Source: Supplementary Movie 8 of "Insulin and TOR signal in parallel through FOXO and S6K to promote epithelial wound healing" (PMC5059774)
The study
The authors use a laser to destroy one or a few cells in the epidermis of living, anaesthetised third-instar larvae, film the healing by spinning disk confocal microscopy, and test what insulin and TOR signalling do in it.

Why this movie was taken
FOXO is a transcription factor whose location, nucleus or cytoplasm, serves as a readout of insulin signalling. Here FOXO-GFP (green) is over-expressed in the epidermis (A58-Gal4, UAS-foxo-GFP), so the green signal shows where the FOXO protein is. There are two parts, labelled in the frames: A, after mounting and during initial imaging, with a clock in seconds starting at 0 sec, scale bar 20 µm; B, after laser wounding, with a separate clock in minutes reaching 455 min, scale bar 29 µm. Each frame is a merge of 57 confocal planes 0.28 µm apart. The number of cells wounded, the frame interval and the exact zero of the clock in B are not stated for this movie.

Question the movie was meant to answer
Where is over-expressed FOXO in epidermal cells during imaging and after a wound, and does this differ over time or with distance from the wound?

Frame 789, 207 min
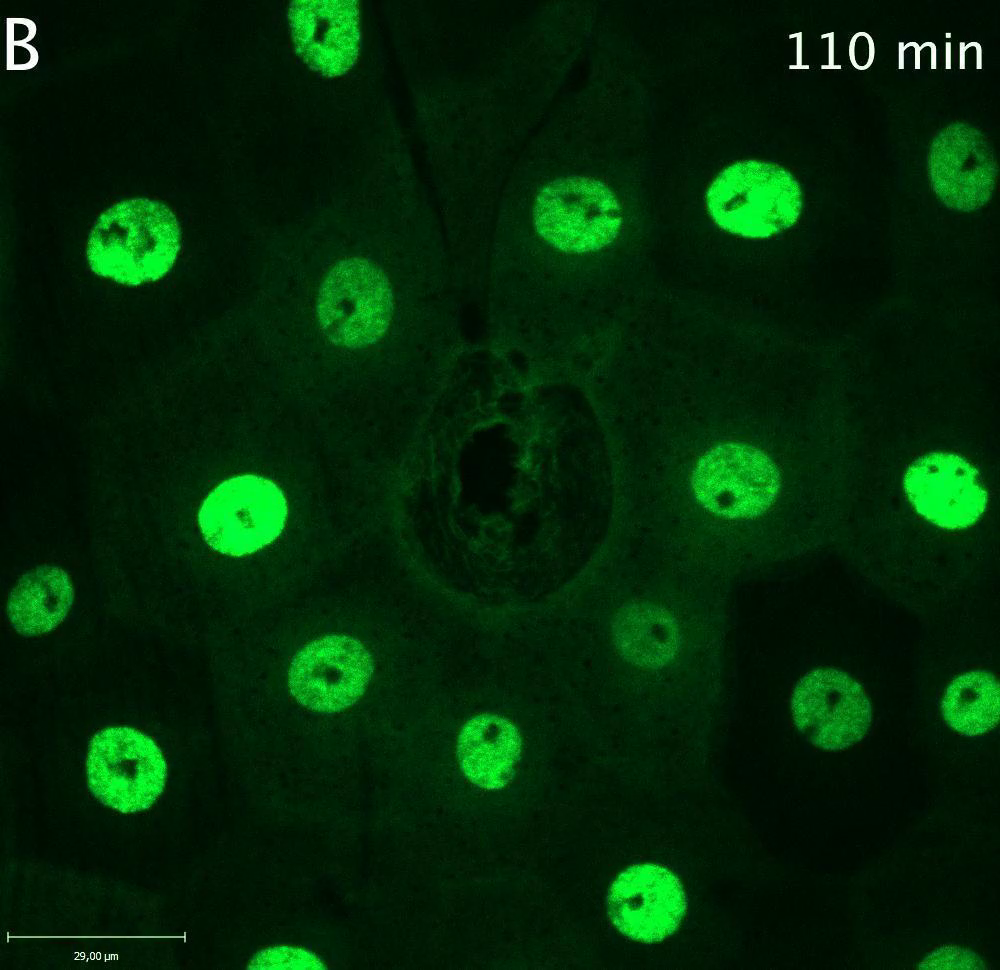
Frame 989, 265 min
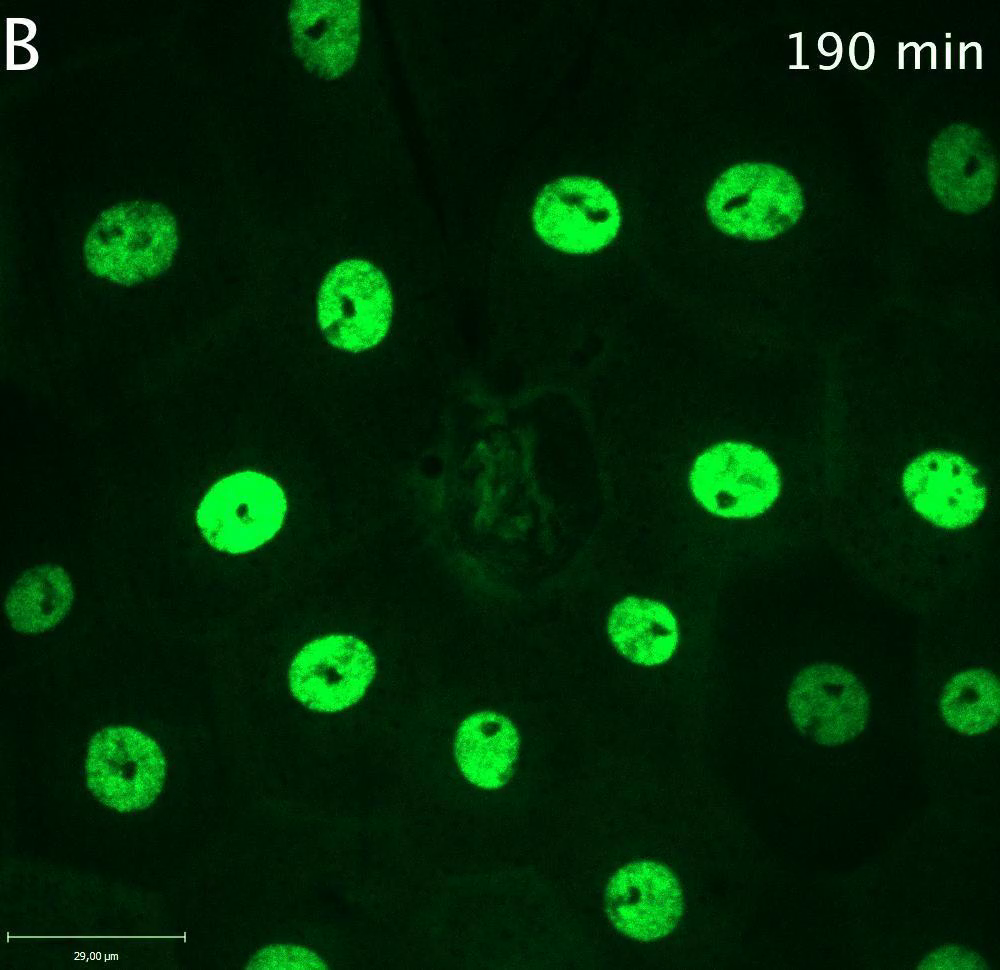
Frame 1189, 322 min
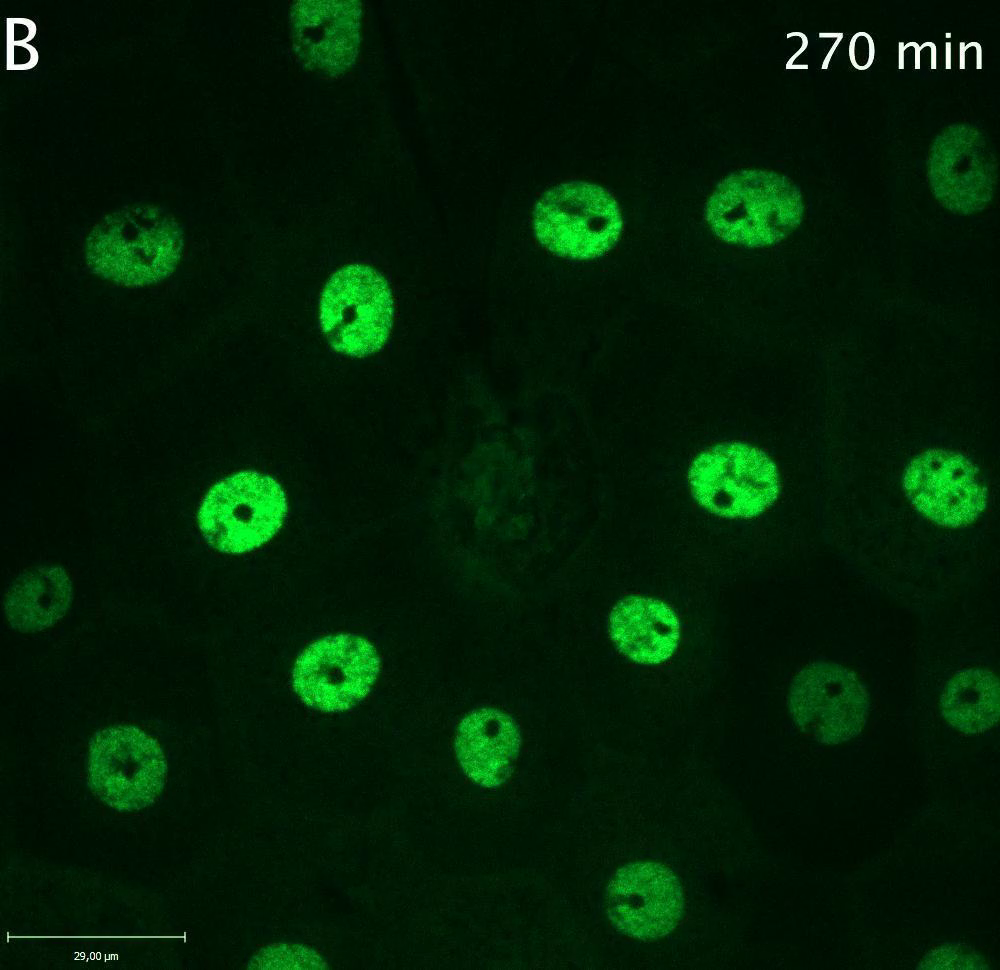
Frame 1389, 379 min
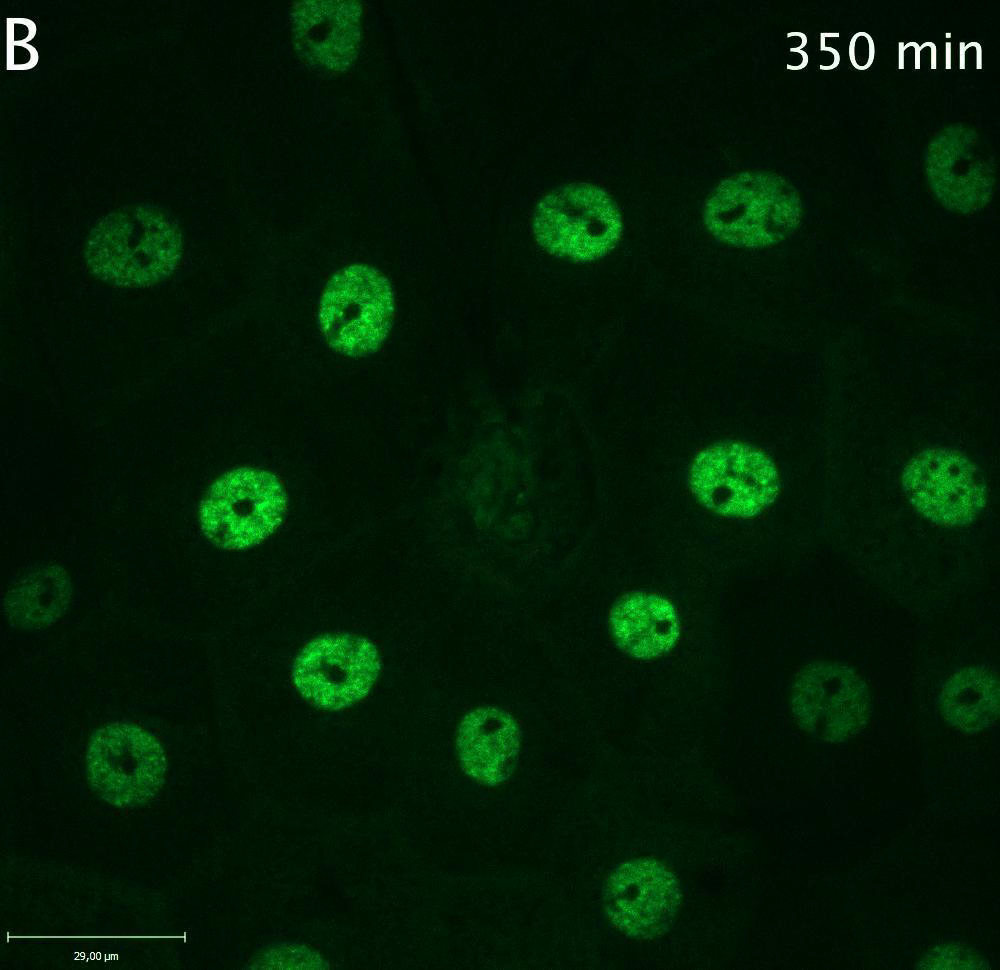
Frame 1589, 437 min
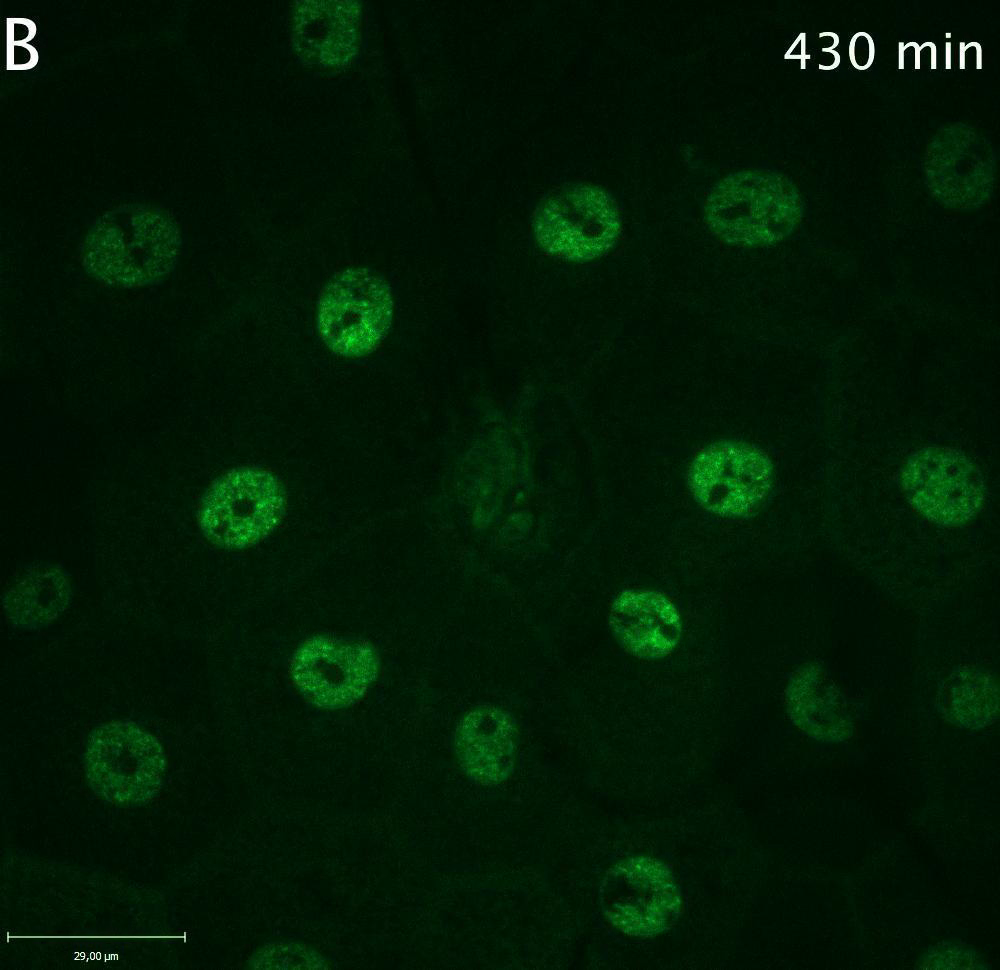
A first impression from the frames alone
Cells that exported FOXO after the wound end with more nuclear FOXO than most cells that did not. Frames: before the wound, near and distant nuclei are similarly FOXO-rich. Near 55 min the distant ones are far brighter. After closure the order reverses: from about 190 min to 430 min most wound neighbours, especially the left, upper and right ones, stay brighter than most distant nuclei, forming a long-lasting FOXO-rich ring around the seal. The notes say only that the groups become more alike. Inference: cells with a history of export may make more FOXO-GFP, stabilise it, or import it more fully. A lasting after-effect of the wound pulse is possible. Delayed import alone could also mean a later peak and so less decay by the end. Brighter illumination at the field centre could exaggerate the ring, but would not explain the crossover in time.

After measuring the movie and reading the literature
Wound-edge cells regain nuclear FOXO late, then outlast neighbours
In one fly larva, cells bordering a healing wound refilled their nuclei with the protein FOXO about two hours later than cells farther away, then faded along a similar curve, so they were still brighter hours later, partly because they had been brighter before the wound.

The decisive tests cannot be run: there is one wounded FOXO-GFP larva here, no raw intensities, nuclear reference or off-centre wound. The only other FOXO movie shows no late excess, but ends at 168 min. What follows is what one larva shows.

When an epidermal cell is destroyed, its neighbours push FOXO out of their nuclei, a sign of insulin signalling. The first reader saw that hours later those neighbours hold more nuclear FOXO than most distant cells.

The reversal is there. Seven neighbours average 117 against 195 in ten distant cells at 55 min, but 130 against 72 at 350 min. At 350 and 430 min 6 of 7 neighbours outshine every distant nucleus, and 7 of 7 outshine all but one.

But the groups did not start equal. Neighbours were already 1.36 times brighter. Relative to their own start, the excess at 350 min is 1.45-fold, not 1.94-fold. By that measure 6 of 7 exceed every distant cell at 350 min, one by a hair, and 3 of 7 at 430 min; subtracting local cytoplasm, 3 of 7 and 1 of 7. Six or seven of 7 still exceed the distant median. The shift is real; a sharp ring is not.

Timing accounts for much of the rest. All 10 distant nuclei peak at 45-100 min and all 7 neighbours at 140-220 min. Aligned to its own peak, the fading does not differ measurably: 72 and 71 per cent left after two hours, 49 and 50 per cent after 200 min, also without the saturated cells. Neighbours do not peak higher relative to their start.

Three results resist this. Within the neighbours, later refilling does not predict more late FOXO, and one that refilled by 35 min kept the most. A rough whole-cell estimate leaves neighbours 9-34 per cent ahead, which whole-cell bleaching would not give. Loss tied to nuclear residence, or FOXO lowering its own supply, are untested guesses.

The paper states that over-expressed nuclear FOXO late on exceeded pre-wound levels. Its Fig. 6b shows this larva to 190 min, where some distant nuclei are already paler, but it neither compares the groups nor goes further. Distant cells overshoot more, 2.07-fold at 55 min, so overshoot is not a wound-cell property; imaging stress may drive it (inference).

My judgement: a delayed version of the known response plus a brighter start, with a small unexplained residue. Photoconvertible FOXO with a nuclear reference and an off-centre wound would decide.

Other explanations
1. Brighter field centre or higher starting expression, alone (~0.15). For: 1.36x before the wound; wound at field centre; normalised counts fall to 3/7 or 1/7 at 430 min. Against: a static field cannot invert and re-invert the order; no clear distance trend among far cells (rho -0.32 to +0.12 from 230 min); far cells similar or slightly lower at the start (9, 18, 3; pre 139, 131, 106) end at 103, 79, 81 against 100-142 in neighbours, although cell 9 overlaps the dimmest neighbour.
2. Uneven bleaching (~0.05). A brighter centre should dim neighbours faster; in clock time 230-350 min they fade more slowly. But 350-430 min half-times are mostly shorter in neighbours (98-158 min) than in far cells (115-314 min), possibly because far cells near background.
3. Exporting cells make or stabilise more FOXO-GFP, a lasting memory (~0.15). For: pool excess 1.09-1.34x, cell 10. Against: aligned decline the same, no higher relative peak, no excess in Movie 5.
4. Wound raises Gal4/UAS output (~0.05). DsRed2-Nuc by the wound in Movie 2A falls or stays flat to 126 min; in Movie 1A some wound-side nuclei stay bright or rise, saturated and not interpretable. Different driver, stable protein.
5. Focus drift (~0.02). Some nuclei are partly shadowed after ~390 min; the effect is maximal at 350 min.
Causes can add.

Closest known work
Nearest, opened: PMC5059774 (source). Same: same larva, export, re-entry, late nuclear level above pre-wound. What is left as new: the near-versus-far reversal after ~190 min, the aligned decline, and the caveat that distant cells overshoot more.
PMC8971462 (opened): in Drosophila, Tctp and 14-3-3 reduce cytoplasmic Foxo; amount and compartment are coupled, but no wound or time course, and it does not predict protection in the cytoplasm.
PMC3929751 (opened): wounded human skin raises AKT1, SGK1 and 14-3-3 transcripts, consistent with FOXO export; no single-cell dynamics.
PMC3713452 (abstract only): FOXO with 4E-BP and PDCD4 represses translation; a possible route by which nuclear FOXO lowers its own supply, untested here.
PMC7486942 (abstract only): YAP exit and re-entry linked to transcription; other protein, short times.

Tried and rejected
Pre-wound normalisation (shrinks the effect; only 3/7 or 1/7 neighbours above all far cells at 430 min); local cytoplasm subtraction; gamma; saturation and leave-out of cells 9, 10, 3, 18; distance trend; peak alignment; within-group delay correlation (null, n=7 and n=10); whole-cell pool (1.09-1.34x at 350-430 min, p=0.14 in one setting at 430 min; fragile, merge type unknown); endogenous FOXO (no excess by 168 min); DsRed2-Nuc in Movies 1, 2 (saturated, few far cells); Movie 9 (field too small, folds). Eight literature searches found no report of the ring.

